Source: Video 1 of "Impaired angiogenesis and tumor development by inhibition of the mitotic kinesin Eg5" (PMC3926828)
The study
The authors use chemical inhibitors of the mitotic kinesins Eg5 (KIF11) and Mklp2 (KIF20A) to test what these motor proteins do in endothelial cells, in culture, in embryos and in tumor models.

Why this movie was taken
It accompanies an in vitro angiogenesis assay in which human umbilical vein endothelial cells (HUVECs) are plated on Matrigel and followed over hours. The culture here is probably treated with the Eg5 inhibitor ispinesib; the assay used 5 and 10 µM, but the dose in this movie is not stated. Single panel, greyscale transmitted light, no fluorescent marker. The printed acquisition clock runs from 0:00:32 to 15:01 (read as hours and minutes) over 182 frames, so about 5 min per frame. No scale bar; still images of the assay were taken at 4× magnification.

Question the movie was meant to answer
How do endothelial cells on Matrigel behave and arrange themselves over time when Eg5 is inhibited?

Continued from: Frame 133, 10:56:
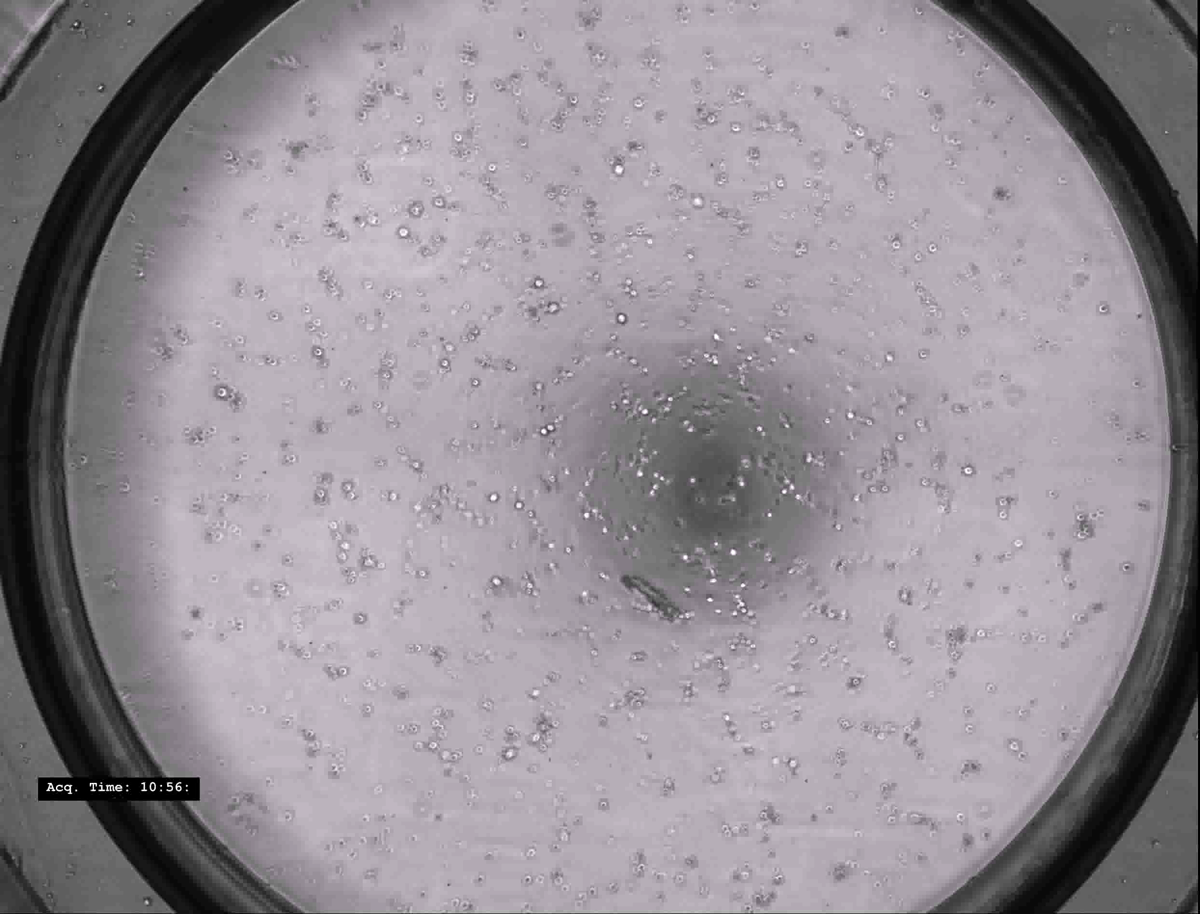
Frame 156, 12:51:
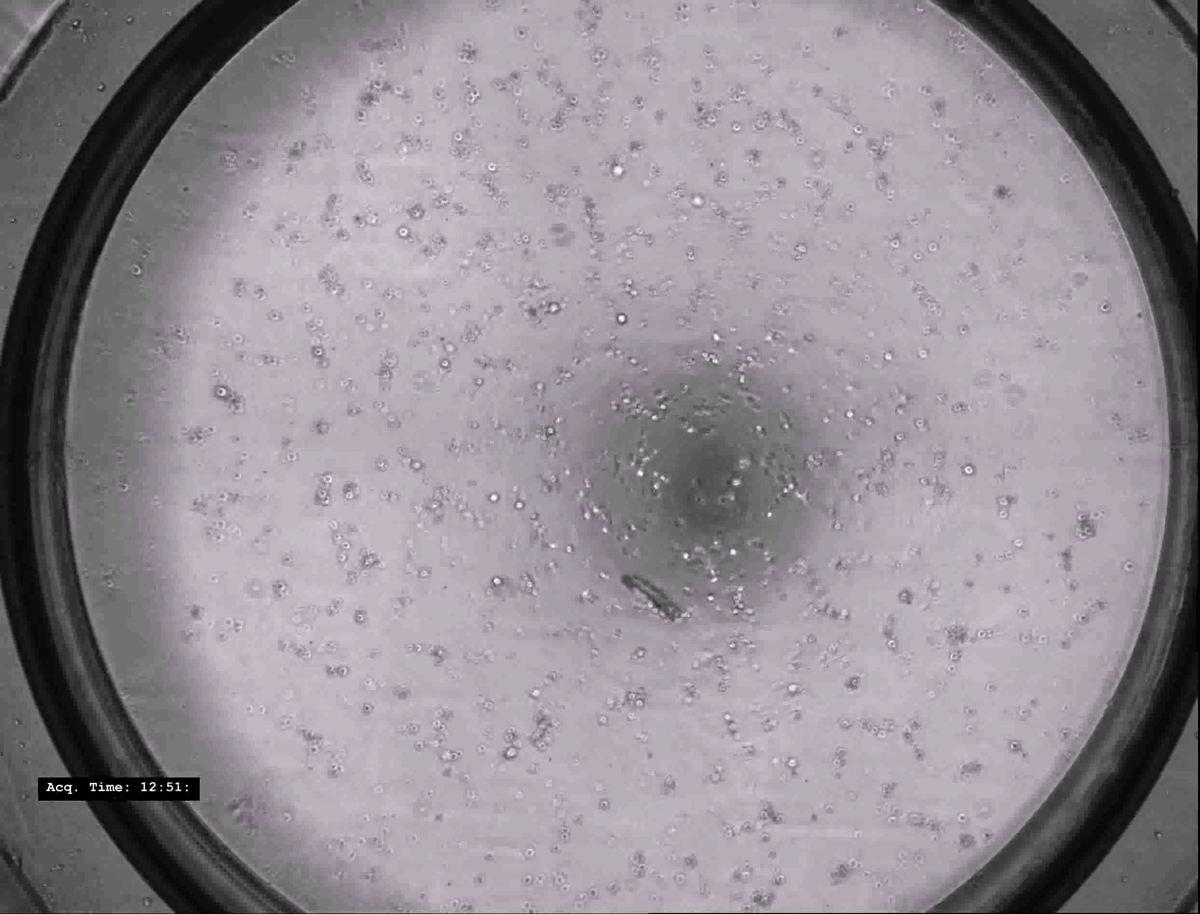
The endothelial cells remain locked in isolated clumps and short chains: over nearly two more hours, almost none change position and no bridge crosses the gel. Near the left well edge, the same groups persist with only small internal shifts. Both net migration and the earlier inward gathering have therefore nearly stopped, leaving the cells neither assembling cords nor breaking down en masse. Failed protrusion with blocked Eg5 would fit, but so would adhesion loss or slow toxicity.

Two strongly refractile, round cells remain in the upper centre. The one that rounded up at about 4:00 has now kept that shape for almost nine hours without dividing, and its neighbour has been round throughout. Normal mitosis is excluded by that duration; arrest, detachment and death remain. Closer to the well centre, another bright cell loses its sharp refractile outline between about 10:56 and 11:21 without visibly splitting in two; it may have flattened, degenerated or shifted out of focus. Such losses continue one cell at a time, so the number of sharply refractile cells keeps falling although the pattern of clumps does not change.

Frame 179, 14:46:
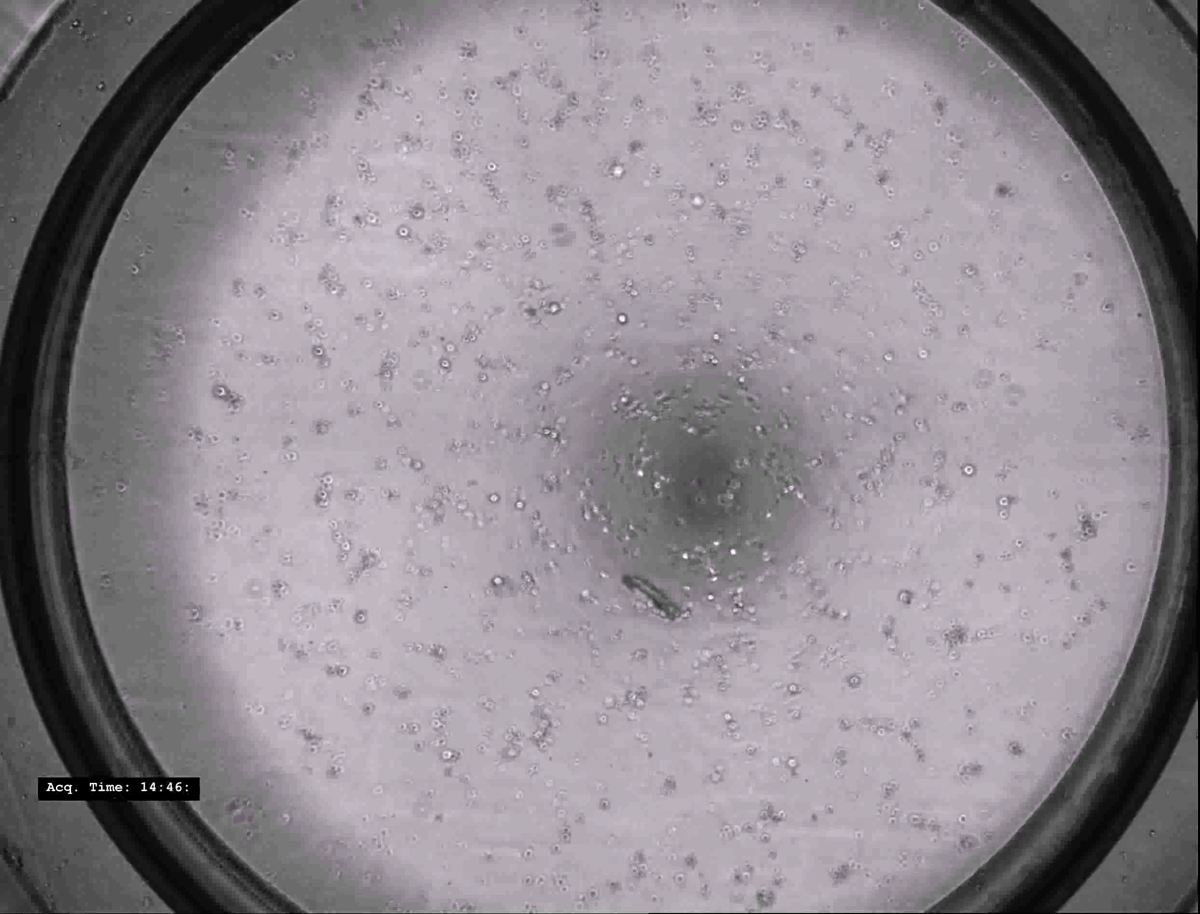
The endothelial cells end the assay almost as they entered its later hours, as isolated clumps, short chains and rounded singles, with no cord or mesh after nearly 15 hours. Almost all keep their places, so simple delay is now unlikely: the companion culture, probably the solvent control, keeps a mesh of cords at the same age. Probably the cells here no longer extend protrusions or pull hard enough to reach neighbours. Blocked Eg5 could cause this through interphase microtubules, but so could poor adhesion or declining health.

A few cells still change on the left side of the well. One rounded cell beside a stacked pair loses its sharp refractile outline between about 13:31 and 13:46 and shrinks to a small granular remnant without visibly dividing, and a nearby clump looks more ragged. The shrinkage fits degeneration better than flattening.

The two bright round cells persist in the upper centre. One rounded at about 4:00 and has gone more than ten hours without visible division; the other has been round since the first frame. That rules out normal mitosis for both but cannot separate arrest from detachment or death.

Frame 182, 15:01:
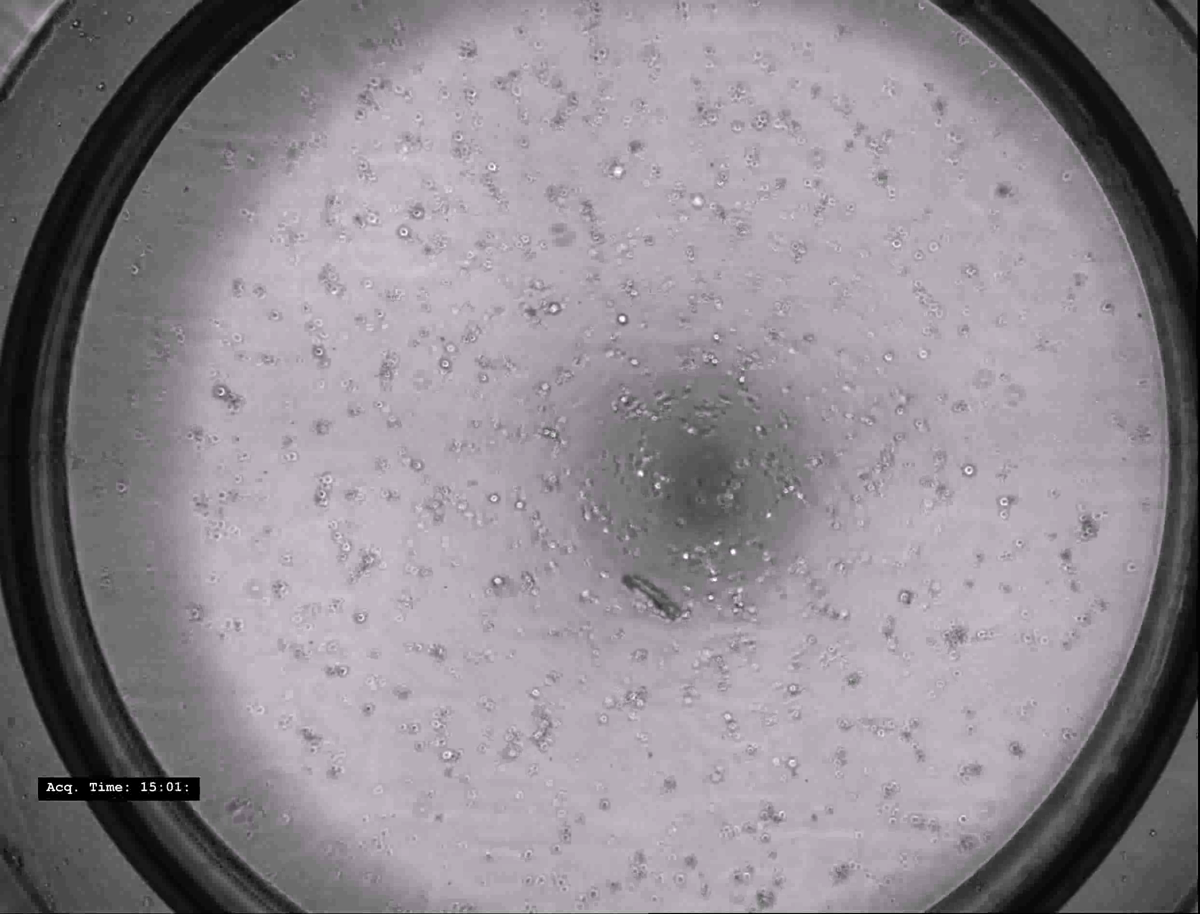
The endothelial cells do not visibly reorganise in these last 15 minutes: clumps, short chains and rounded singles keep their places, and the assay ends with no cord network. The compact pair and ragged groups toward the left well edge hold their form, and the bright round cells in the upper centre neither divide nor break up.

Over the whole movie, early local gathering and a few slender bridges gave way to loosening, granular breakdown and then near-stasis. The cells therefore probably made contacts and contracted, but could not sustain the protrusion and traction needed to bridge the gel. The companion culture, probably the solvent control, has formed cords around large open meshes, so the assay itself can support a network. Because so many cells stayed rounded from the start without a visible wave of division, mitotic arrest alone is an unlikely cause. An interphase role for Eg5 would fit, but poor adhesion or slow toxicity remains possible, and the granular breakdown of many cells favours some toxicity; a viability marker would be needed to choose.

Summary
HUVECs on Matrigel normally attach, stretch toward neighbours and pull on the gel until cords enclose open meshes. In untreated HUVECs this is mainly cell stretching with little migration, begins almost at once and peaks at about 8 hours (PMC3013101). Here that programme began but was not completed. At 0:00:32 most cells were round, lying singly, in clumps or in short chains, with slender cells linking some groups near the centre. By 1:50 neighbours had drawn closer in places, but clumps near the left edge were already turning granular. From 3:46 assembly stalled, and an arched bridge in the upper centre broke up between about 4:11 and 4:31. Local gathering continued at 5:41 and 7:36, but links were lost; between 8:31 and 9:00 one extension collapsed and one compact knot loosened into granular bodies. After about 10:51 the culture was nearly static, and at 15:01 it had no cord network. Sharply refractile spots fell from roughly 1,250 at the start to 650 at 5:41, 330 at 9:31 and 140 at the end. Falling image sharpness explains only part of this. Failed spreading and protrusion probably explain the early defect, with declining health added from early on.

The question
The movie answers partly. If this is the ispinesib-treated culture, endothelial cells under Eg5 inhibition make short-range contacts and a few transient bridges but do not form cords or meshes within 15 hours. The companion culture, probably the solvent control, is already spread into strands at its first frame, has open meshes by 5:42 and keeps them to 15:02. Delay or a non-permissive assay is therefore unlikely, although each condition is a single well and the first frames already differ. The movie does not show why. Ispinesib also slows migration and sprouting of lymphatic endothelial cells at nanomolar doses, but 200 nM is toxic in their spheroid assay (PMC12893108), well below the 5 to 10 µM used here. An interphase role for Eg5, poor adhesion and toxicity all fit, and the granular breakdown keeps toxicity prominent. Mitotic arrest of most cells is unlikely, because most were round from the first frame. A confirmed dose, a dose series and a viability marker are needed to attribute the failure to Eg5.

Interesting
First, slender links form or persist for a few hours and then fragment into beads, mainly between 1:50 and 9:31. Cells may contract while matrix anchorage or junctions fail, or they may bleb and die. I am fairly sure of the fragmentation but not its cause; imaging labelled actin, VE-cadherin and microtubules, with gel-embedded beads to measure traction, would test this.

Second, two round bright bodies stay in the upper centre for hours. One is round from the first frame; the other rounds up between about 2:50 and 4:00 and then holds for about 11 hours without dividing. Normal mitosis is excluded; the second could be arrested in mitosis, and either could be detached or dead. I am sure of the persistence but not of their state; a histone reporter and a death dye would distinguish these.

Third, refractile cells become scarcer and clumps granular throughout, starting near the left edge before 1:50. This is probably gradual death of cells that never divided on screen. My confidence is moderate: sharpness and lighting drift contribute, but two round cells keep their brightness almost to the end, and the companion culture shows no such early loss. Caspase imaging, drug washout and an ispinesib-resistant Eg5 would separate death, reversible inhibition and off-target effects.

